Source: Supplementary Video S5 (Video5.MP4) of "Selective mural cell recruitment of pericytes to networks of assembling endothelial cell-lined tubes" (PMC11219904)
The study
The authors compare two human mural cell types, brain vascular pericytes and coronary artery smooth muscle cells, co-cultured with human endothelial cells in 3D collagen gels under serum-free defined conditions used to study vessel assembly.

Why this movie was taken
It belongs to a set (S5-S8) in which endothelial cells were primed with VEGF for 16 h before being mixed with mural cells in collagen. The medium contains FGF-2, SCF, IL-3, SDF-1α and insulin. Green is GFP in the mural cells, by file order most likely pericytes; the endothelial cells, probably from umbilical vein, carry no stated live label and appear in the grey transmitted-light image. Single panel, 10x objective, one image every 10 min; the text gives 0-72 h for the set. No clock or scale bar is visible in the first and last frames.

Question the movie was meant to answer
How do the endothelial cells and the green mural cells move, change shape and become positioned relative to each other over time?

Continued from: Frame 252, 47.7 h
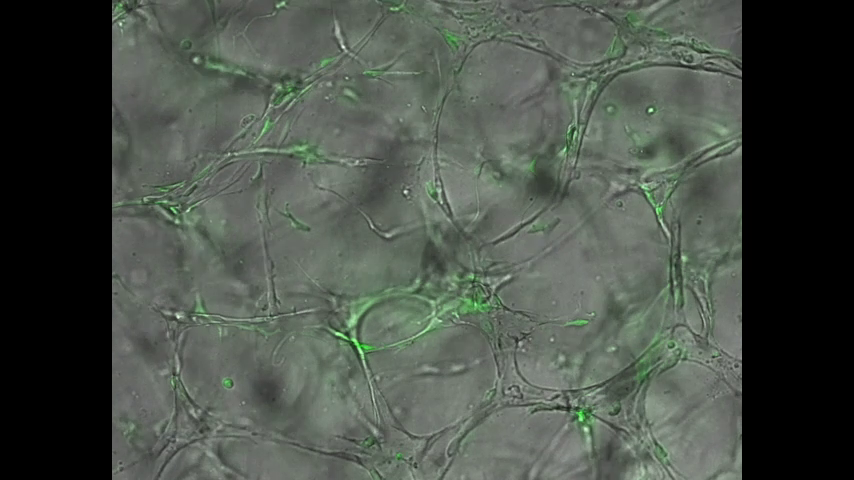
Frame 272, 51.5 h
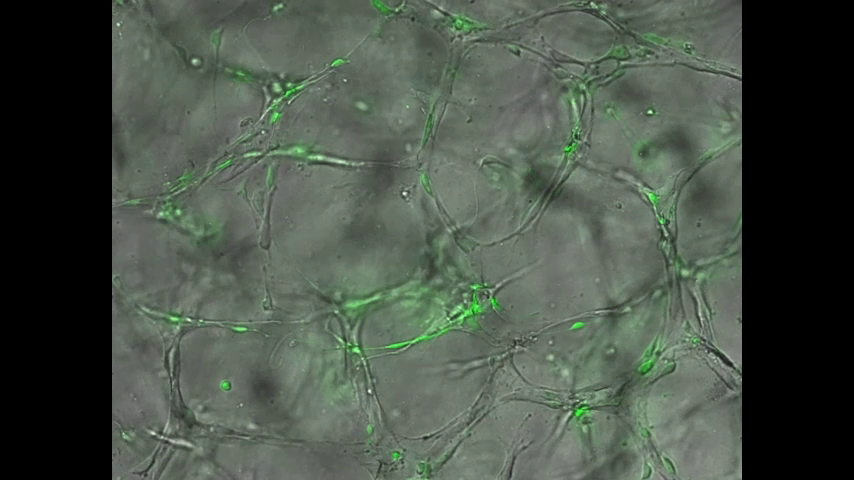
The endothelial cells have bridged the gap that sprouts and a mural cell were reaching across. From 48.3 h an endothelial process advanced past the GFP cell, and by about 50.9 h it linked the spiky tip below the cluster to the right-hand strand. The GFP cell shortened into a compact body just beneath it, so it may have guided the sprout but does not cover the link.

Above, the central and right-hand strands met at an apex by 49 h. That apex then lost its tie to the GFP cluster and relaxed into a smooth curve, consistent with tension being redistributed. The left-hand strand now reaches the central column again. By contrast, the wide diagonal withdrew to a stub, so its loss was not just focus, and the descending left arm narrowed to a thread.

The mural cell that had left the right-hand strand rejoined it by 49 h, and another reached the left arm without preventing its failure. The ring is less distinct, by remodelling or defocus.

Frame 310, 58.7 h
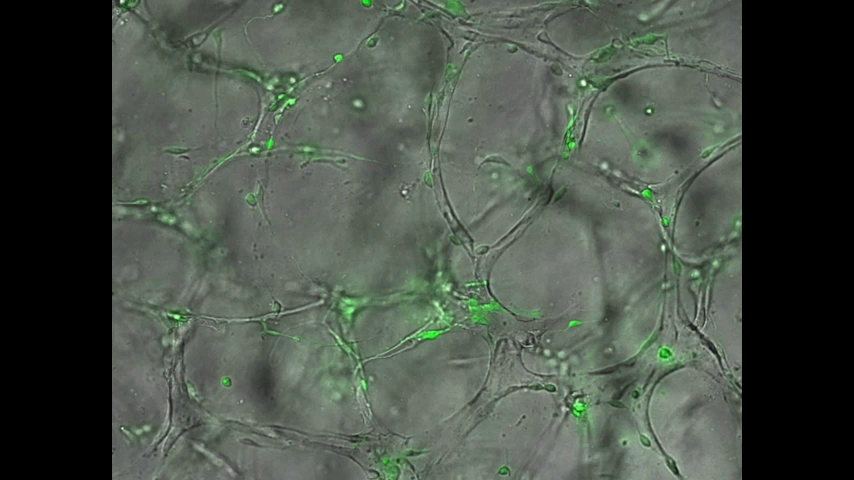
The endothelial cells are narrowing the network to fewer, smoother routes. The central and right-hand strands parted at their shared lower curve by about 54 h, rejoined as a sharp V by 55.1 h, then gained a stem to the GFP cluster. Two long, parallel edges in the central arm suggest a tube, though no lumen is proven. The lower-left strand has also firmed into a smooth, continuous path.

Weak links were lost. The descending left arm snapped by 52.6 h and its upper part recoiled, while its lower remnant stayed as a small cell on the lower-left strand. The left-hand strand's tie to the central column thinned over hours and parted by about 58 h. The gap I called bridged at 50.9 h reopened by about 54 h, leaving its compact GFP cell behind.

Mural cells remain mostly along strands, but several are rounder, including one at the lower-right junction, perhaps repositioning, dividing or losing adhesion. Below the lower-left strand, a GFP cell reached toward the next column by 56.2 h, then shortened, so this process probably gained no firm hold.

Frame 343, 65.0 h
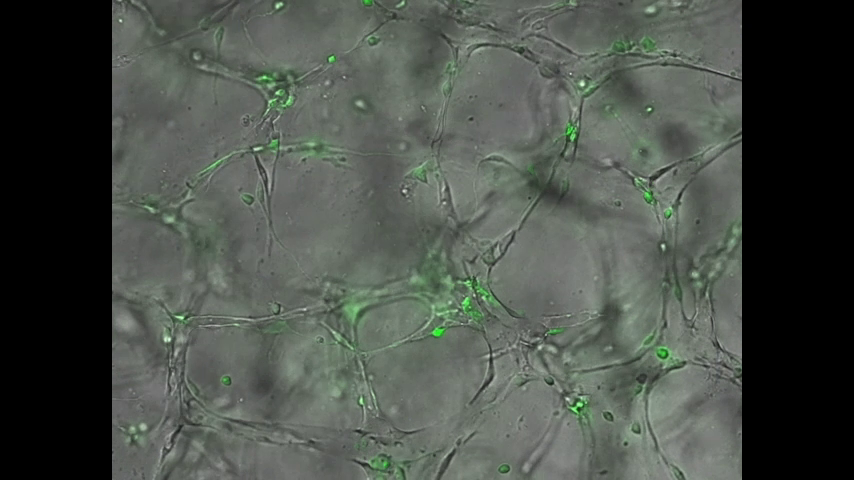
The endothelial cells are still failing at weak points, even along strands that looked like tubes. The V-shaped junction lost cohesion from about 61 h: its central arm drew away and one edge of the stem was lost. By 63.8 h the two arms met again in a curve, but by 65.0 h the junction was frayed and the central arm had narrowed from two edges to a thin strand. Its possible tube may therefore have collapsed. The column below the GFP cluster stayed smooth until about 63 h, then came off the lower route and withdrew to a tip, probably under actomyosin tension.

Repair continues: two fine endothelial processes re-enter the reopened gap beside the GFP cell, and another extends downward from the left-hand strand. The ring is clear again, so its earlier fading was probably defocus.

A GFP cell left the central arm and spread triangularly in collagen. The upper-right GFP sheet rounded up, while the round lower-right mural cell did not visibly divide. Near that cell, a dark body took on a rounded outline by about 63 h, perhaps a detached or dying cell.

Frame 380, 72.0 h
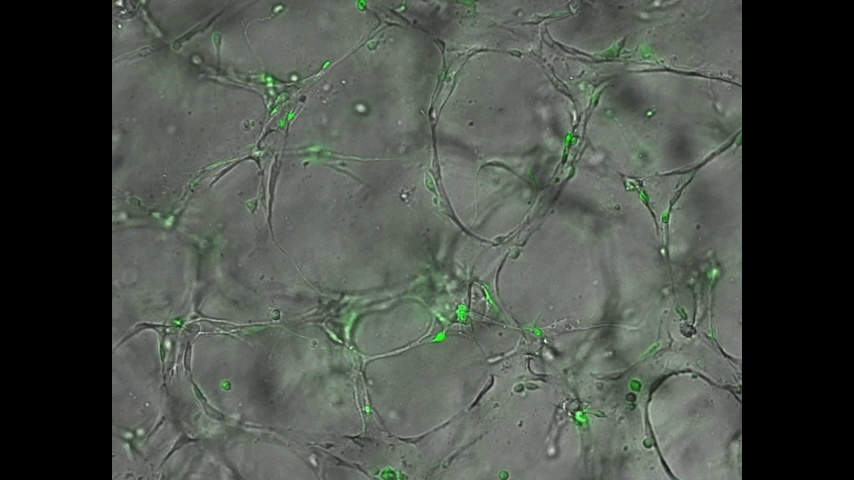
The endothelial cells are still swapping links at the end of the recording, but some routes now form smooth loops. The central and right-hand strands rejoined below about 66–67 h. As their stem to the GFP cluster detached around 70–71 h, they relaxed into a rounded curve, probably because its downward pull was released. The narrowed central arm is again smooth and double-edged, so last time's thinning did not mean permanent loss; a lumen remains unproven. The withdrawn column below the cluster reached the lower route again by about 69.7 h but lost its upper tie.

By contrast, the far-right descending strand thinned to a thread, ending near a dark, granular body that is probably a dying cell. Its former lower curve broke up, leaving a GFP spindle without clear endothelial support. More dark, rounded bodies joined the first at the lower-right junction by about 67 h, so cells there may be dying or detaching as the strands fail.

The triangular mural cell returned to the central arm, and another stretched at the detached stem's foot. The round lower-right mural cell shifted toward those bodies without dividing. Mural cells thus still attach reversibly, preferring strands without guaranteeing their survival.

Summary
Endothelial cells build the network and mural cells move onto it, while both keep revising their contacts. At 0 h the two populations were single, dispersed cells. From about 3.4 h the endothelial cells elongated, met in short cords by 6.6 h and formed a branched network by 12–18 h, probably through integrin traction, Cdc42/Rac1-driven protrusion and collagen digestion. Mural cells first extended processes near their starting sites; from about 20 h some shifted their bodies onto strands, and by 28–42 h they crawled along them in both directions. Collagen tunnels, contact guidance and endothelial factors could all contribute; in related cultures PDGF-BB acts together with PDGF-DD, ET-1, HB-EGF and TGF-β1 [PMC9441561].

From about 14 h endothelial links repeatedly broke and re-formed, probably because actomyosin tension tested weak junctions. Some routes became smooth and double-edged, but the wide diagonal, prominent at 40.7 h, was lost by 51.5 h. A ring below centre persisted from about 41 h to 72 h. At 72 h rounded loops remained beside frayed or broken strands, with some dark, rounded, possibly dying cells. Lumens were never proven.

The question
The movie answers this partly. Endothelial cells change from round to spindle-shaped and branched, then join into strands and loops (0, 12.2, 28.3 h). Mural cells extend processes, elongate along strands and crawl on them; clear examples of joining are at 24.3, 34.8 and 35.6 h. Association is reversible: one left the arch after 43.9 h, and others left and rejoined strands between 47.7 and 72 h. An unlabelled, probably endothelial, cell also left the arch at about 41.4 h. By 72 h many, but not all, mural cells lie along strands.

A single plane cannot show whether they sit outside the tube wall, and unlabelled or weakly labelled cells make some identities uncertain. Within the set, GFP patterns from about 24 h onward rearranged faster in S5 and S6 (overlap after about 1.5 h, 0.28 and 0.24) than in S7 and S8 (0.73 and 0.68), where GFP cells stayed more compact. That would fit pericytes being more motile than smooth muscle cells if file order gives the cell type, but the files carry no captions. The effect of VEGF priming cannot be judged from this movie.

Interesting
First, mural contact did not guarantee link survival: a strand touched by two mural cells shortened by 43.1 h, and the left arm failed by 52.6 h despite a mural cell arriving. Stabilisation may need time or basement membrane. I am confident of the events, less of the cause. Compare link lifetimes with and without mural cells, staining collagen IV and laminin.

Second, strands lost ties and then relaxed into smooth curves (51.5 h, 70–72 h), suggesting that tension shapes loops. Confidence is moderate, since focus also drifts. Laser-cut single links, measure recoil, and repeat with a myosin inhibitor.

Third, endothelial strands sometimes regained lost routes, including the central arm (narrow at 65.0 h, double-edged at 72.0 h) and the column below the GFP cluster (69.7 h). Surviving collagen tunnels might guide this re-entry; confidence is low, because edges can be separate cells and focus varies. Image labelled collagen and endothelial membranes in 3D, and block MT1-MMP after the network forms: re-entry should continue, since endothelial cells in existing tunnels are reported to remodel without MT1-MMP [PMC9441561].

